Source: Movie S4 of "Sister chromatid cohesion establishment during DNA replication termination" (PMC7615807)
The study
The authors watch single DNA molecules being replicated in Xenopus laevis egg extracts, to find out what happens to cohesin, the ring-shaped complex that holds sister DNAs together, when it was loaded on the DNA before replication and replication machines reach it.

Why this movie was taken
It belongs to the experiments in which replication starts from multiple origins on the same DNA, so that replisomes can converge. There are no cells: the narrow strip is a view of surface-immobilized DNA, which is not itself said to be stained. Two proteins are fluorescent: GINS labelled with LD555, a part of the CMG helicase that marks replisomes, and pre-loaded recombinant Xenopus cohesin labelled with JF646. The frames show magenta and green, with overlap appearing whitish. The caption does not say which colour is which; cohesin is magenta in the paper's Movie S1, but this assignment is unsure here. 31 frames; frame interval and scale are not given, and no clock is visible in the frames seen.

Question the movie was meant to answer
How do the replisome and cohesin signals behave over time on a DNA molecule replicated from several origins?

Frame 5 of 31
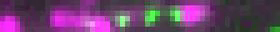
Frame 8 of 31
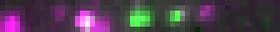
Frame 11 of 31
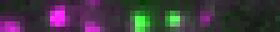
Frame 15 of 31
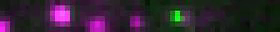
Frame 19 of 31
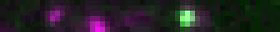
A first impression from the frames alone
Cohesin enters the closing gap with an inner fork and is left at the termination site when GINS disappears. Seen: cohesin overlaps the inner replisome from the cohesin-rich side (4-6) and lies between the two inner GINS signals (7). It is faint or hidden on the merged GINS (8-11). A separate cohesin focus is at the same site in the frame GINS vanishes (12) and stays compact to about 18. Known: in egg extract, CMG is unloaded after forks converge. Inference: a fork can sweep cohesin to the meeting point, and CMG unloading leaves it on replicated DNA, so termination could help place cohesin on sisters. Alternatives: a new cohesin slid in, or the frame 8-11 overlap is bleed-through.

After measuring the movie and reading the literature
Cohesin stays where two replication forks meet
On the one DNA molecule in this movie, two replication machines meet and disappear and a cohesin signal stays at the meeting point; this is real, but it is exactly what the paper reports and what the movie was published to show.

What this movie cannot do comes first. It shows one convergence event on one molecule, so it cannot test whether cohesin is found at meeting points more often than elsewhere, and cohesin is also present at other places on the same DNA. Nor can it show that the ring holds both sisters. Those tests are in the paper, not in these pixels.

Within that limit the first reader saw correctly. Two inner replisomes approach, merge into one bright GINS spot in frames 8-11, and the GINS signal falls to background in one step at frame 12, while the outer right replisome stays to the end. At the meeting point a cohesin signal without GINS is present in 7 of 7 frames from 12 to 18, measured in a fixed window. It then dims and broadens but stays above its flanks on average to frame 31.

The weak link is frames 8-11. Compared with GINS-only forks in Movies S2 and S7 measured identically, magenta exceeds leakage in 3 of 4 frames; frame 8 does not. Display scaling may differ between movies, so this is a bound, not a calibration. Heavy haze before frame 7 leaves open whether the left fork carried this cohesin all the way or both forks closed on one already between them. A newcomer arriving exactly at frame 12 is less likely.

S1 and S2 show a single fork pushing cohesin, S3 shows cohesin staying where forks merge, and S7, with p97 inhibited, shows GINS persisting and separating again.

None of this is new. Movie S4 is captioned as CMG disassembly and cohesin retention at a termination site, and Fig. 2D and fig. S9B both plot this very molecule. Retention is the majority outcome but not the rule: 58% of 43 and 51% of 45 events, the rest moving or being removed. Cohesin at Fen1-marked convergence sites resists high salt.

The reader suggested that CMG unloading helps place cohesin. The paper's p97-inhibitor data split that idea. Without unloading, 67% of 27 events show cohesin sliding on past the meeting point and only 4% show it left behind between bypassing replisomes, so position does seem to change (comparison across experiments is my inference). Sister tethering, however, does not differ significantly. Later yeast reconstitutions find related behaviour between converging helicases, and also replisome passage through cohesin. The finding is real and is the paper's own headline result.

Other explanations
(1) A different cohesin slid in or loaded around fr 12: about 8%. For: excess is higher after GINS loss, and frame 8 shows no excess beyond leak. Against: 3 of 4 pre-loss frames exceed leak at the same place, and no spot is seen crossing from either side in fr 11-13. (2) Cohesin already between the forks, trapped by both rather than carried by the left: about 25%, compatible with the main reading. For: magenta shoulder at x 125-150 in fr 1-7. Against: the magenta peak moves with left inner GINS in fr 5-6. (3) Bleed-through: under 3% for fr 12-18 (no green there); about 15% as the whole of the fr 8-11 signal, since the leak bound crosses movies. (4) GINS bleached rather than unloaded: about 5%; against: a check, and persistent merged GINS in S7.

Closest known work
PMC7615807 (source, opened): same molecule and event, quantified; nothing is left as new. PMC7619401 (opened at passages): purified yeast proteins; cohesin between converging CMGs is trapped when they stall (passing one in 16% of cases) or pushed by one across the other when they cross, without eviction; no egg extract and no CMG unloading, and it stresses replisome passage through cohesin. PMC7619402 (opened at passages): reconstituted cohesion; cohesin stays DNA-bound through synthesis; bulk, and cites the source for pushing to termination sites. PMC7282809 (search abstract only): conversion and de novo pathways in yeast.

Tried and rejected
Leak from the outer right fork of S4: not usable, as that fork carries or passes cohesin (ratios -0.04 to 1.06). Wide-box photometry in fr 1-6: spoiled by haze and neighbouring forks. Peak-picked excess after fr 12: replaced by a fixed window because picking biases upward. Claim that all four frames 8-11 exceed leakage: withdrawn, 3 of 4. Claim that CMG unloading is irrelevant to cohesin placement: withdrawn; the p97i counts say it is irrelevant to tethering only. No search hit gave another egg-extract report of the event.

